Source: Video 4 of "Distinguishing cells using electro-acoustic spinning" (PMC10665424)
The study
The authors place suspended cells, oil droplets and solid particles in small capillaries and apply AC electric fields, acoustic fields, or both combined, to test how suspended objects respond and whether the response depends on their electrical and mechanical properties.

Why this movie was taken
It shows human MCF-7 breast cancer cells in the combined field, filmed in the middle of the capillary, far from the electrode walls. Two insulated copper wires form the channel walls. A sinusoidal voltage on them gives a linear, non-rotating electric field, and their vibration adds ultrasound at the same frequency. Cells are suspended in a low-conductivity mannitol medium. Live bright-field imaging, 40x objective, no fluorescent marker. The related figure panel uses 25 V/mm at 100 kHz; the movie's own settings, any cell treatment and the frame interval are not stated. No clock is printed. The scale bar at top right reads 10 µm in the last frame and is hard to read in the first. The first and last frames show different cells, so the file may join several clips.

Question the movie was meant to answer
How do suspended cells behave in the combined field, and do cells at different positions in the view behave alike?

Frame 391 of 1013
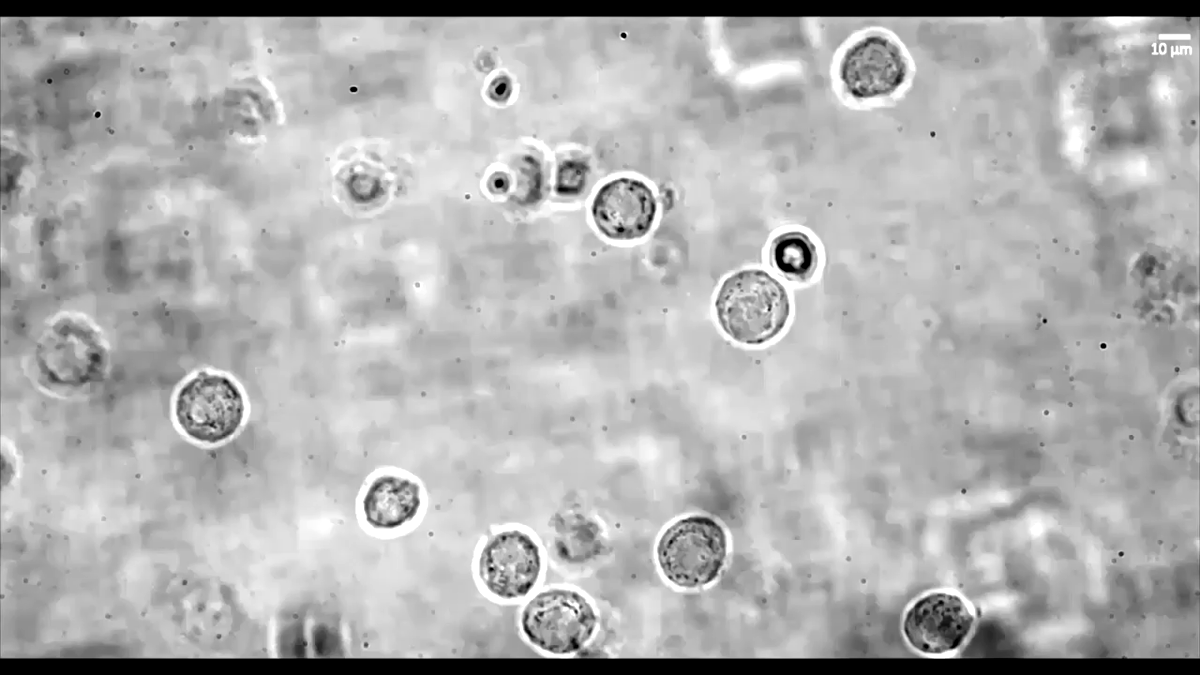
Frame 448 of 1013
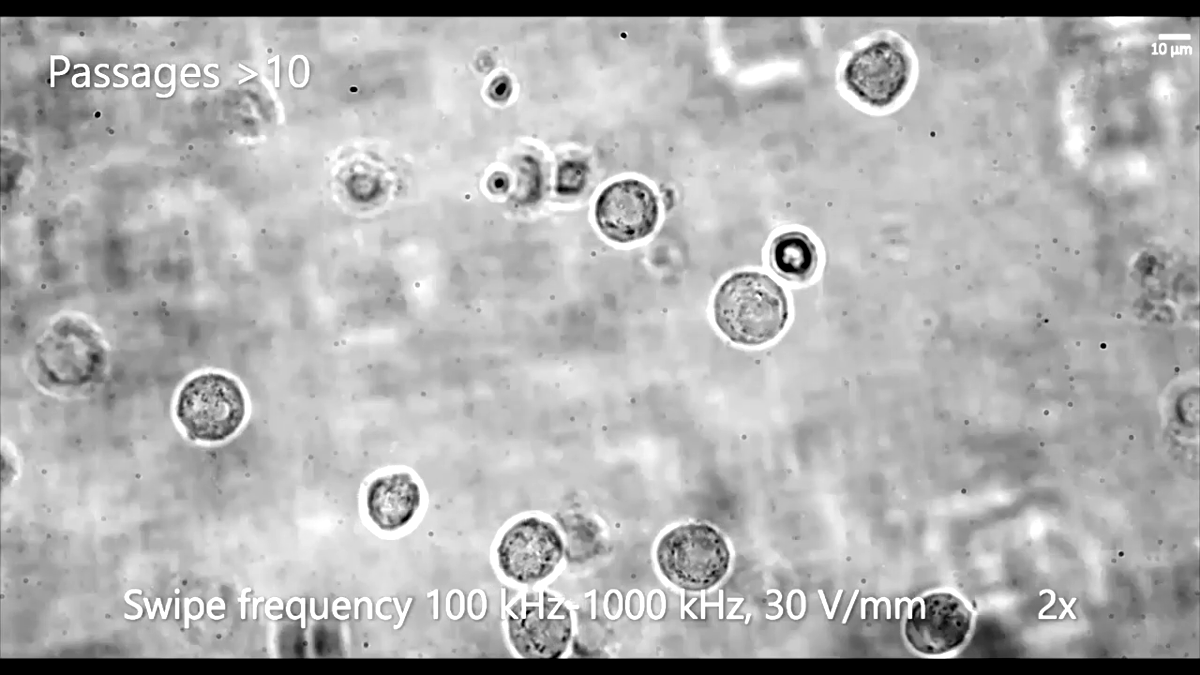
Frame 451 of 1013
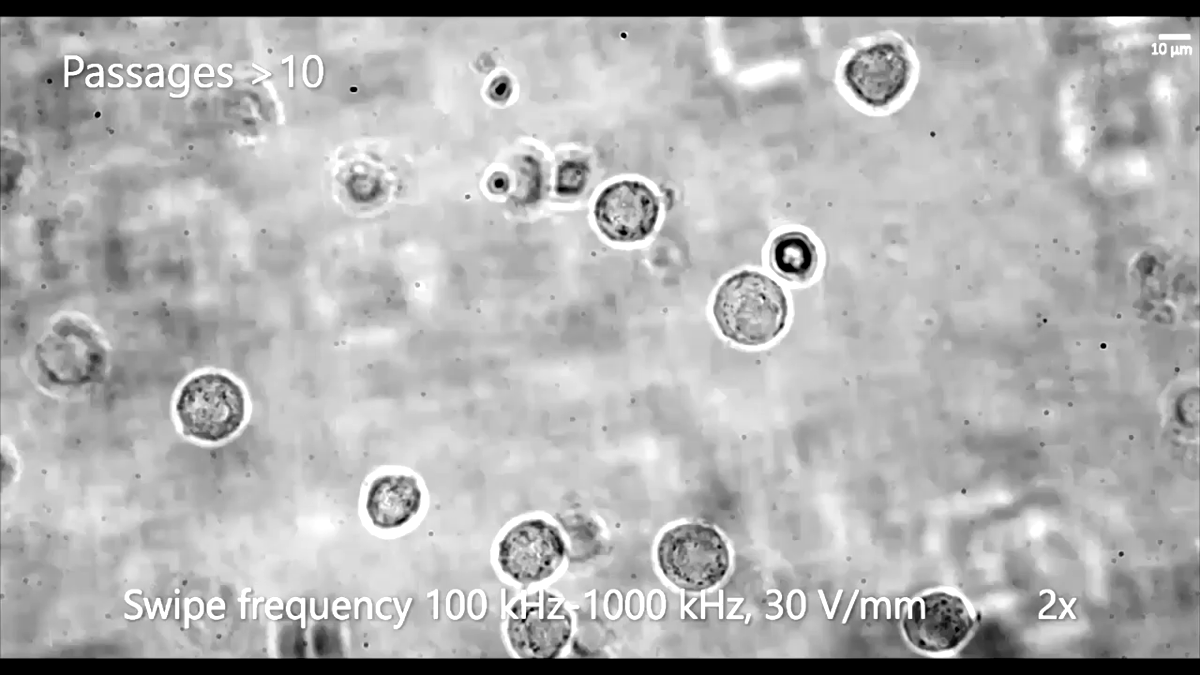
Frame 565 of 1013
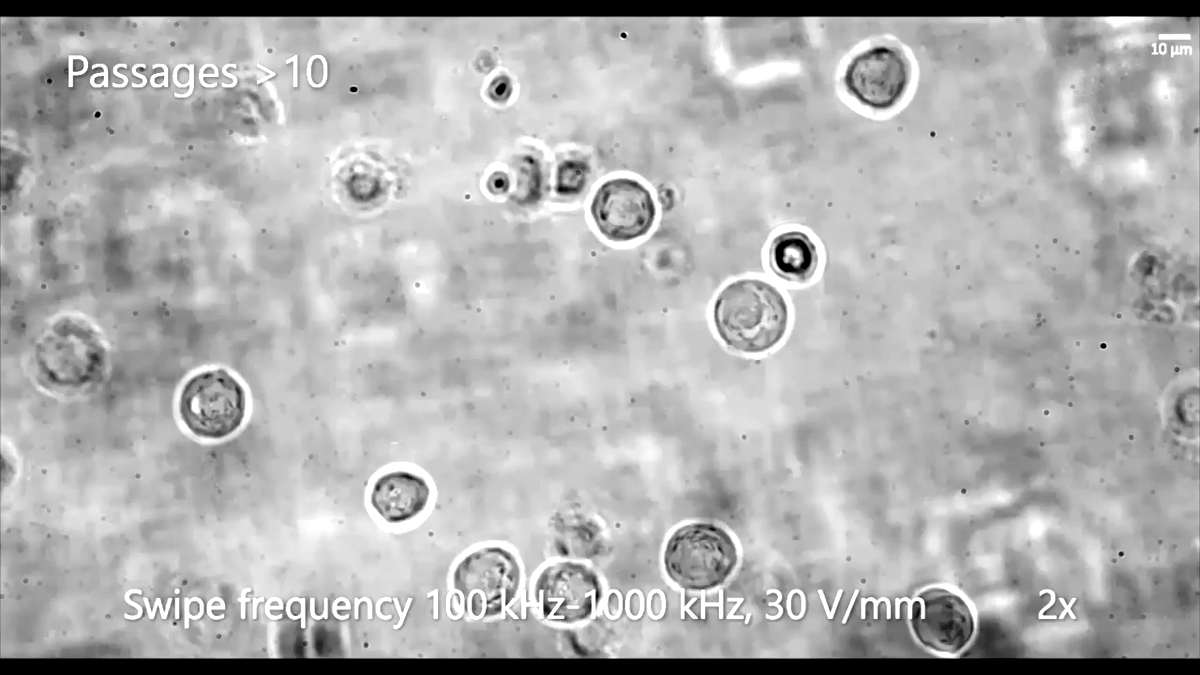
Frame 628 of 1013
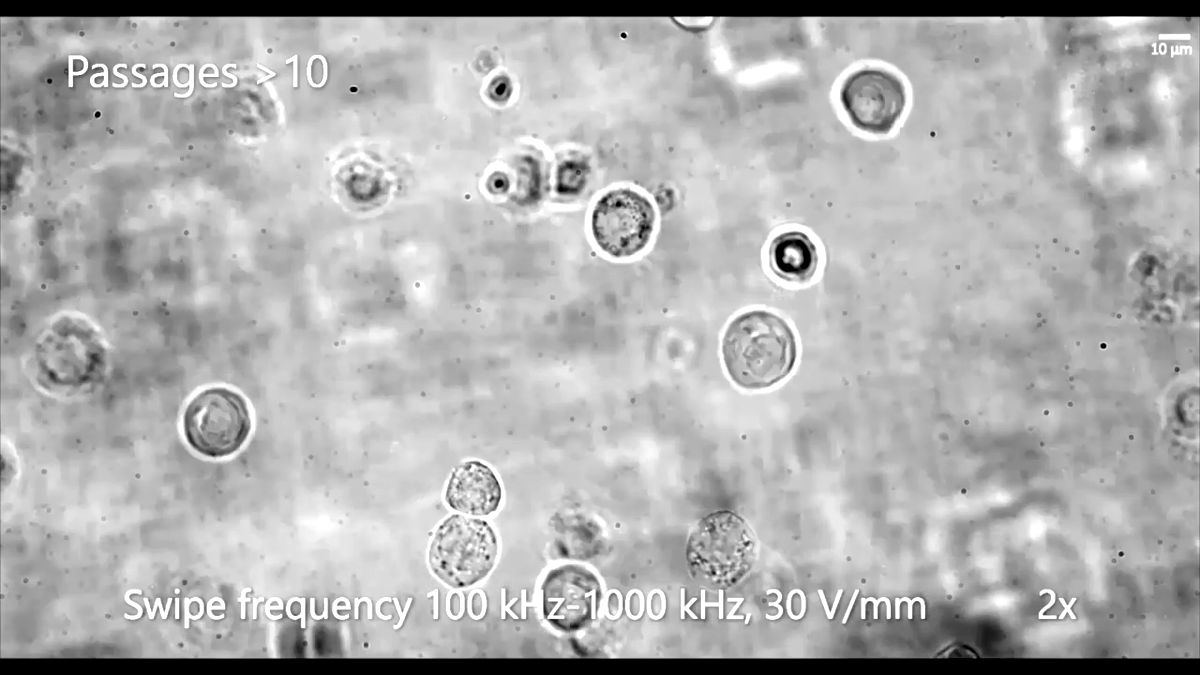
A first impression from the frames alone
Touching stops a cell's spin only after about frame 600, which suggests two interaction regimes. Seen: before about frame 600, contact does not stop rotation. The doublet's line of centres turns well over 90° clockwise, its upper partner spins several times faster than that line while touching, and the large cell spins against a fixed sphere. After about 605, each cell that joins a partner or chain loses its own spin, and the pair or chain settles near one upright axis. The summary treats contact arrest as general, but the early doublet is a counterexample within the same clip. Known: aligned dipoles favour a fixed chain axis, whereas a continuing torque favours an orbiting pair. Inference: during the sweep, the balance between torque and dipole alignment may switch from spinning rotors to locked chains. Differences between partners, adhesion or depth are alternatives.

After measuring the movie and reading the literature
Cells stop spinning mid-sweep, touching or not
In one frequency-sweep clip an early close pair of cancer cells kept spinning and circling, while later 4 of 7 followed cells stopped spinning, two of them on touching a neighbour and two before or without any visible touch, so contact alone does not account for the change.

Suspended MCF-7 cells spin when an AC electric field and ultrasound of the same frequency act together. The first reader proposed that touching stops spin only after about frame 600 of a sweep clip, so that rotors give way to locked chains. The tests this needs (logged frequency, a held pair, a reversed sweep, depth) cannot be run on this file, so the mechanism is untested.

The descriptive core holds in part. The one early pair turns clockwise by more than 120° between frames 391 and 545, passes through upright without locking, then comes apart. Its upper cell spins several times faster than the pair turns. One large cell beside a fixed sphere spins about as fast as isolated cells. Of seven cells followed past frame 600, four stop by frame 671. Two stop at contact: the small cell S on meeting B, which then stays near upright with it, and D when a cluster arrives. The spin measure passed synthetic rotations and gave zero on a stuck cell.

The other two arrests go against the contact reading. B had stopped by frame 601, about 40 pixels from S, and C stopped near frame 612 with no visible neighbour. The early pair may not truly touch: its centres are 6-13 pixels farther apart than its fitted radii allow, against little or no gap later. Three other cells not in contact went on spinning to about frame 750.

My preferred account, inferred and only about 40% likely, is that near frame 601 alignment by the electric field gains on the spinning torque, to a different degree in each cell. Three of five measured cells stretch vertically at that point. Results against it: of those three, only C stops alone; L keeps spinning, and D regains spin while stretched until it is touched. An oil drop in Movie S1 spins while touching neighbours on a fixed axis, so contact and axis do not suffice to arrest a liquid drop; a silent-field string drop in S2 does not spin. A fluid film in the early pair, wall contact for C, and simple adhesion remain open.

The paper states that neighbouring objects in strings spin, and plots mean speed for cells passaged more than ten times, rising and then falling near 1000 kHz. In the parts read it does not report arrest. The nearest opened paper, PMC3988152, already describes frequency regimes of self-rotation and chaining in human cells. What remains is a modest new case: one clip, one early pair, four arrests, unknown frequency.

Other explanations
1. Early doublet held apart by a fluid film or at two depths, later pair in true contact; no regime switch needed. For: 2-4 µm gap against about zero in S-B. Against: similar focus and halo, and about 150 frames of joint orbit. About 0.35, and can hold together with the best explanation.
2. Contact arrest (adhesion or friction) at all frequencies. For: S and D stop within a few frames of touching (2 of 4 arrests). Against: B and C stop without visible contact; the S1 drop spins in contact. About 0.25.
3. Contact with floor or coverslip. For: S, B and C show the strongest rim-contrast change; C's halo fades. Against: the cells keep translating. About 0.2; depth was not recorded, so untested.
4. Change of cell state, such as membrane damage. For: cells look granular once stopped. Against: granularity is confounded by video compression. About 0.1; untestable here.
5. Playback change or splice. Against: step ratios differ between cells, and some cells stop while others speed up in the same frames; the refocus at f629-631 follows the B, C and S arrests. About 0.05.

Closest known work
Nearest: PMC3988152 (opened, passages): human cells have frequency regimes, with self-rotation near the crossover frequency and chaining in positive dielectrophoresis at higher frequency. Same: frequency decides between spinning and chaining. Differs: non-uniform field at electrode edges, no acoustic field, and no followed pair in the passages read. Left as new: one followed pair that orbits and separates, and later cells in the same clip that stop at contact (2) or before or without it (2). 
PMC10665424 (opened): same movie; reports spin in strings and speed against frequency, not arrest. 
PMC3540069 (opened, passages): neighbours affect self-rotation in a non-rotating field, citing Holzapfel 1982, where adjacent protoplasts cause each other to rotate; the sense is promotion, not arrest. 
PMC6795886 (opened, passages): magnetic rotor arrays where dipole coupling against drive selects swinging or full rotation; different system. 
PMC6190311 (abstract only): particle chains in a uniform AC field.

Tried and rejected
First circle tracker gave no output, then lost A, S and B; reseeded with signed edges and restarted after f605. A's spin after f510 and B's between about f411 and f580 are hidden by the caption and not used. A four-frame lag saturated at 15°/frame, so a two-frame lag was used. Granularity as a sign of membrane damage dropped as a compression effect. C's track after about f700 leaves the field and was discarded. The idea that elongation by itself predicts arrest was weakened by L and D.

